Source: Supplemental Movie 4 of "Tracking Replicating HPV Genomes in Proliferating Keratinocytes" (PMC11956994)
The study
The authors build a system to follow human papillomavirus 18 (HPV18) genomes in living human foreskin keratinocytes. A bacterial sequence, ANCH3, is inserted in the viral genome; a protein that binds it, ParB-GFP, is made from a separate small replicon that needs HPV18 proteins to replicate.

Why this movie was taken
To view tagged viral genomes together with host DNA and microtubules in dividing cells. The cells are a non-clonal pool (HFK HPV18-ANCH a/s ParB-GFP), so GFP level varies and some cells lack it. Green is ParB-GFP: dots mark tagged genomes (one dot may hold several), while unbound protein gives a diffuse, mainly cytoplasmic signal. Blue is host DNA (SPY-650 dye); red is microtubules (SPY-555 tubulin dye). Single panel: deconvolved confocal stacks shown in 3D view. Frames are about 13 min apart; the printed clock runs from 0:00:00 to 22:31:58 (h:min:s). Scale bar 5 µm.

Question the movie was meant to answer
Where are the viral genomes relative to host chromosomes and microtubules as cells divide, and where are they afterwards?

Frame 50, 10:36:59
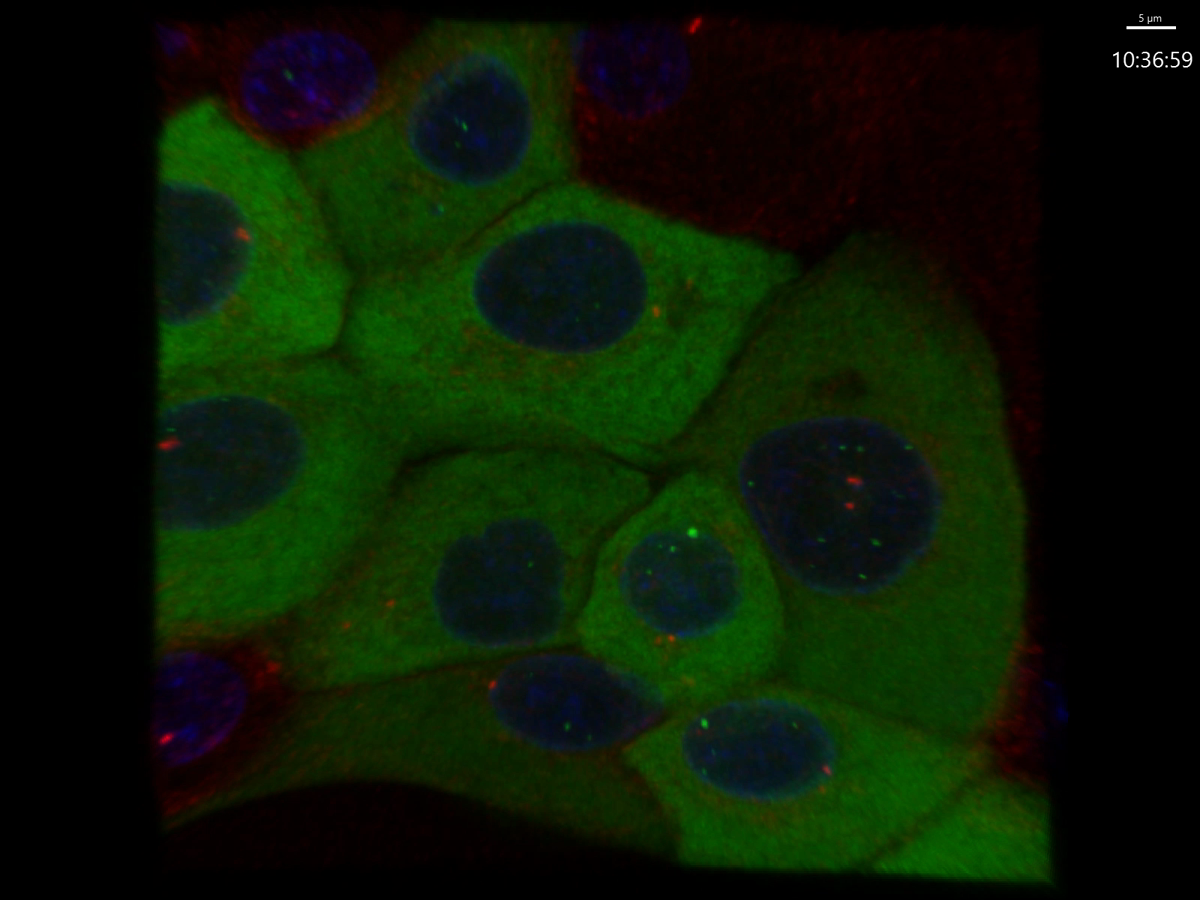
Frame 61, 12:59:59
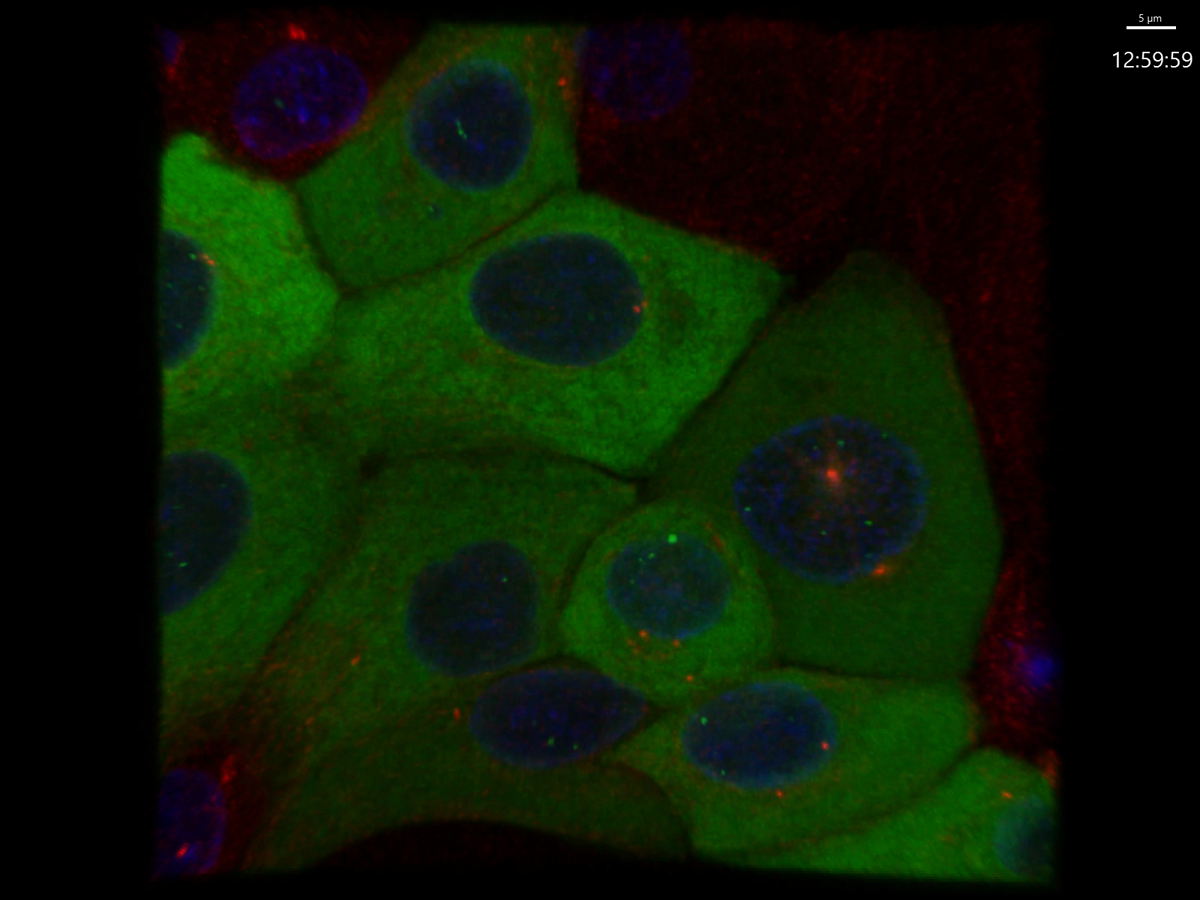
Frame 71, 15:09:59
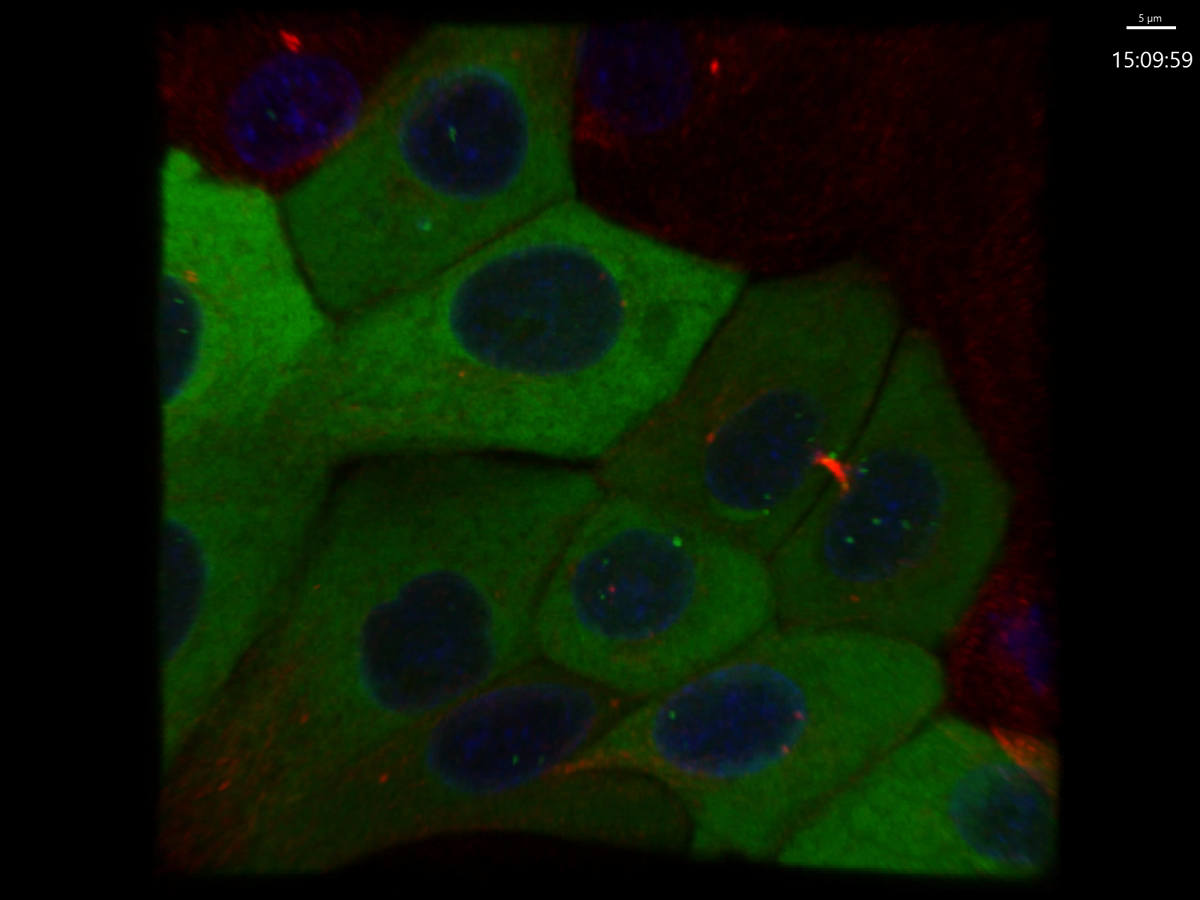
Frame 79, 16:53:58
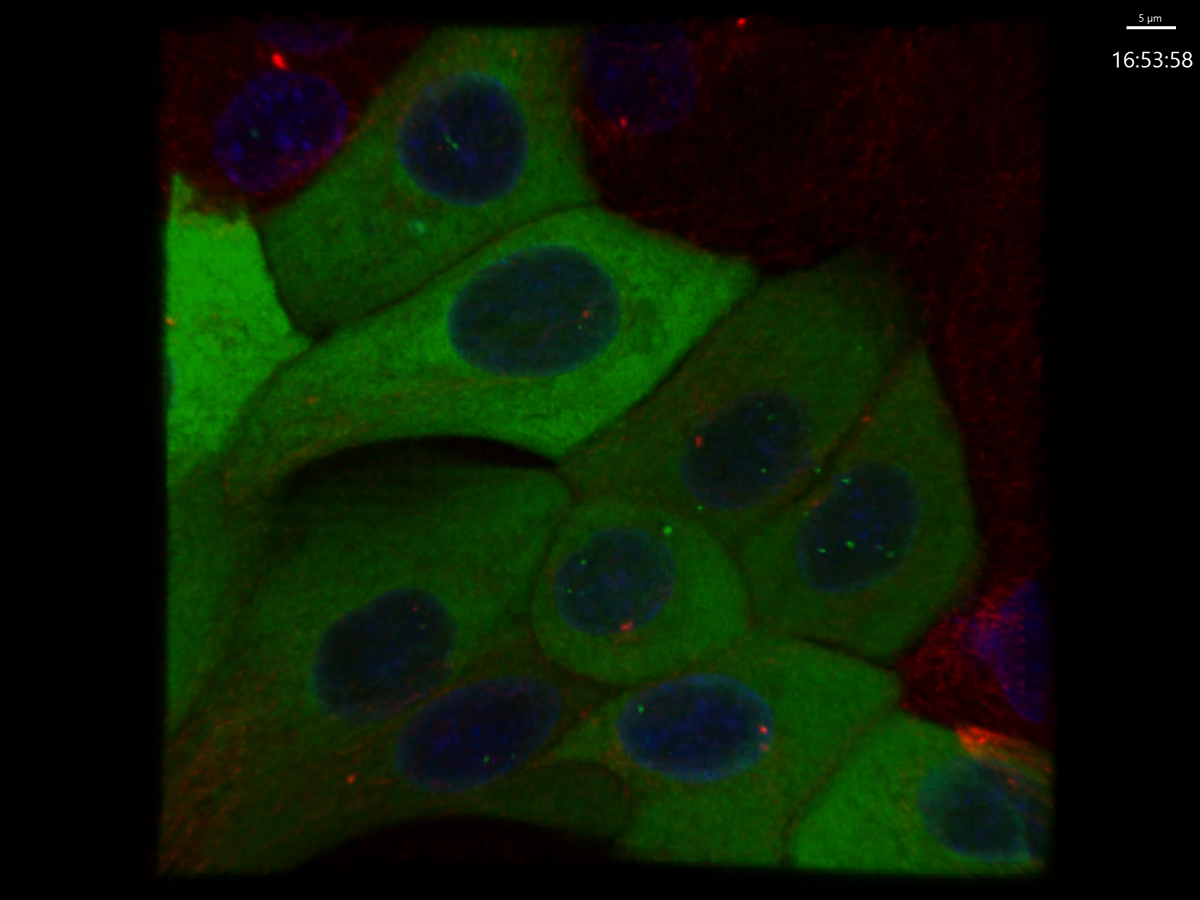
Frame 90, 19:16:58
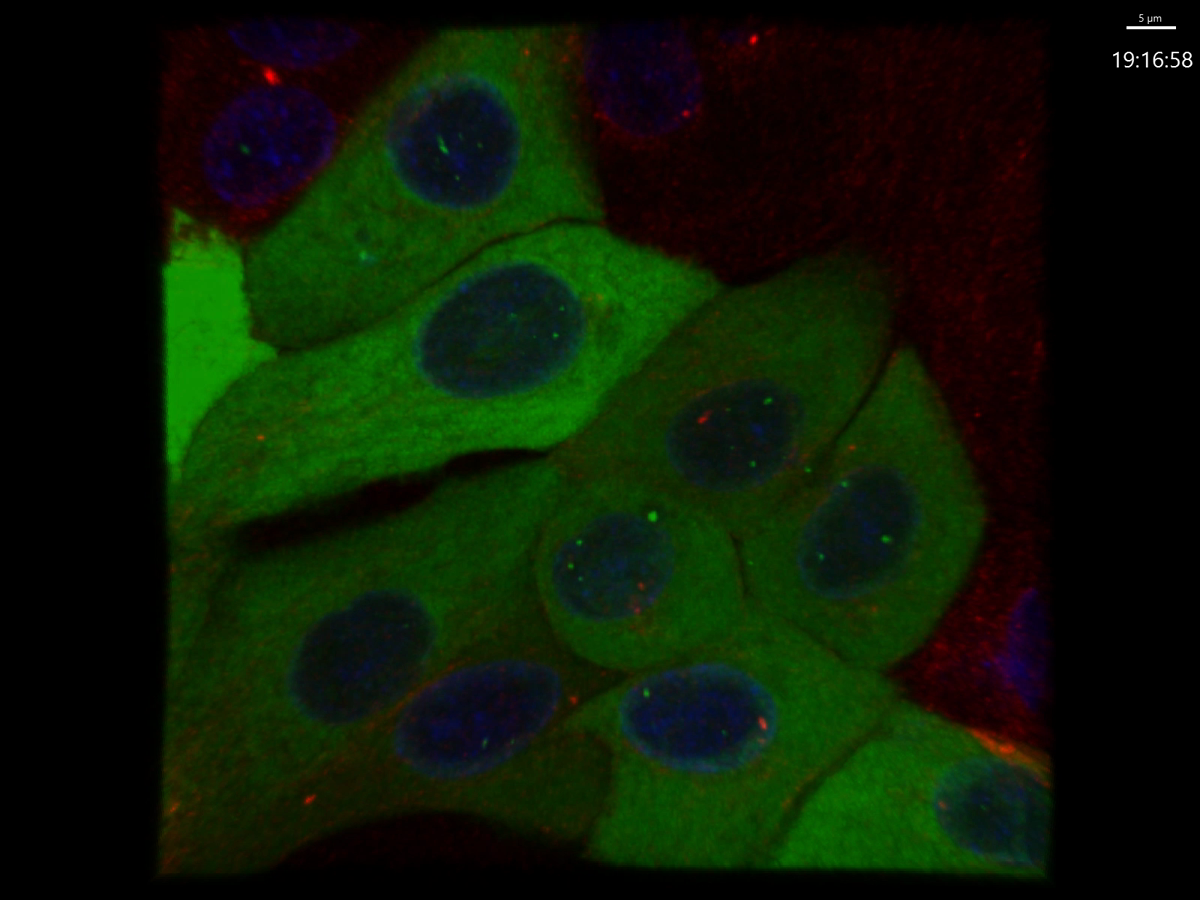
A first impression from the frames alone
Visible genome foci jump at envelope opening, perhaps because cytoplasmic ParB-GFP first reaches hidden genomes. Seen: about seven foci at 12:59 become about seventeen at 13:13, one frame later, then about eleven lie at the plate at 13:25. After the daughters rebuild nuclei (15:09) only about five plus a few are clear. Established: replication cannot double foci in 13 min, and ParB must bind ANCH3 to make a focus. Inference: diffuse ParB-GFP is largely kept out of interphase nuclei here, so nuclear genomes may be under-labelled. Envelope breakdown would mix the large cytoplasmic pool with them and reveal them, and nuclear reformation would hide some again. My notes named only cluster opening and depth. If this is right, interphase counts in this system underestimate nuclear genomes.

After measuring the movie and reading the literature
More viral dots appear when nucleus opens
In the one cell of this movie that can be followed into division, visible tagged papillomavirus dots roughly double as the nuclear envelope opens; the source paper already plots this rise and suggests, without a direct test, that the tag, mostly kept outside the nucleus until then, can now reach more viral DNA.

What cannot be settled comes first. The cause needs FISH counts matched to G2 and mitosis, NLS-tagged ParB and raw stacks; none is available. No other movie exists, and only one cell here is seen before and after its envelope opens.

In that cell the jump is real. Within one fixed region, visible foci number 6-9 for twelve frames, then 16 in the next frame, 13 min later, and 12-14 until anaphase. Inverted images give almost no false spots and a neighbour's bright focus is steady. Light summed over the foci rises 2.4-2.8-fold and light per focus about 20%. My earlier 'threefold' used a larger region for the mitotic cell.

The jump coincides with loss of the dark nucleus. Simple opening of clusters should keep summed light constant and dim each dot, which is not seen. That favours new loading of tag, but not decisively. Against it, nuclear green had already climbed from about 0.34 to 0.47 of cytoplasm in the last prophase frames without more foci; few dim spots were waiting below threshold; and in adenovirus work a mainly cytoplasmic ANCHOR protein labelled almost all genomes. Spots outside the rendered depth would look similar, although the authors' 3D counts also rise. I put loading at about 0.5.

After division, foci overlapping the nuclei fall from 10 to 5 in about an hour while those outside go from 4 to 7; both daughters together end near 6. Foci leaving the nucleus explain part of the fall, so re-hiding is not shown.

The source paper reports the same rise, in n=12 cells with p=0.001 and 0.0001 (Fig. 9B), and 'surmises' the same cause. The effect is variable: 5 of 6 hand-counted cells rise (Fig. 8), and at least two lines in Fig. 9B fall at envelope breakdown. For three cells the text instead stresses unattached puncta. Fig. 5 does not tell whether FISH finds more genomes than ParB: on zoom the bright dots are similar in number. Fig. 7 does not address number. Supplementary Figure 4 was not in the file supplied.

The observation is therefore confirmed in one cell and already published. Its proposed cause is also the authors' own, and untested there too. What remains as new is a rough intensity estimate from one rendered cell.

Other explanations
1) Clusters opening as chromatin condenses or releases genomes. For: the paper says large dots are clusters and that about 40% of puncta leave chromatin at NEBD. Against: summed focus light should not rise 2.4-2.8-fold, and foci should dim; light per focus rose about 20%. Limit: rendered display values, not raw. 0.2 as main cause, likely a contributor. 2) Depth or rendering: rounding, deconvolution or the 3D view shows spots missed in the flat nucleus. For: rendered view only, no raw stacks; few sub-threshold spots beforehand fits foci lying outside the visible depth. Against: 15 µm stacks with 1 µm steps, and the authors' 3D Imaris counts rise too. 0.2. 3) Condensation compacting diffuse tagged DNA into visible dots. Against: no rise in frames 57-61 during prophase, and several foci are off chromatin. 0.08. 4) Noise or global display change: excluded by inverted peaks and steady neighbour. 0.01. 5) Replication in 13 min: implausible on established knowledge. 0.01.

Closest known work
PMC11956994 (source, opened): same cell pool, same rise, same proposed cause, n=12. Left as new: only rough intensity numbers from one rendered cell. PMC6146703 (adenovirus ANCHOR3, opened): mainly cytoplasmic OR3-GFP; dots often follow a sudden GFP influx into the nucleoplasm; FRAP half-time about 53 s. Differs: virus entry rather than mitosis, and almost all genomes were labelled. PMC12345158 (mBio version of the source): tried, not in the open collection. PMC6146708 and PMC7019957 (HCMV and baculovirus ANCHOR): seen in search only, not opened.

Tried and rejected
Global gain change, noise, threshold choice, saturation and background-window choice were tested and do not explain the jump. Corrected on re-check: threefold light became 2.4-2.8-fold with one fixed region; 'FISH dots outnumber ParB dots' withdrawn after zooming; 'fade only over hours' narrowed, because on-nucleus foci halve in about an hour while off-nucleus foci rise. A cytoplasm box in frames 64-65 fell on a neighbour; in-cell value 32-33. First dividing cell not used: no 'before'. Diffuse green patch beside the plate (frames 62-67) seen, not pursued.

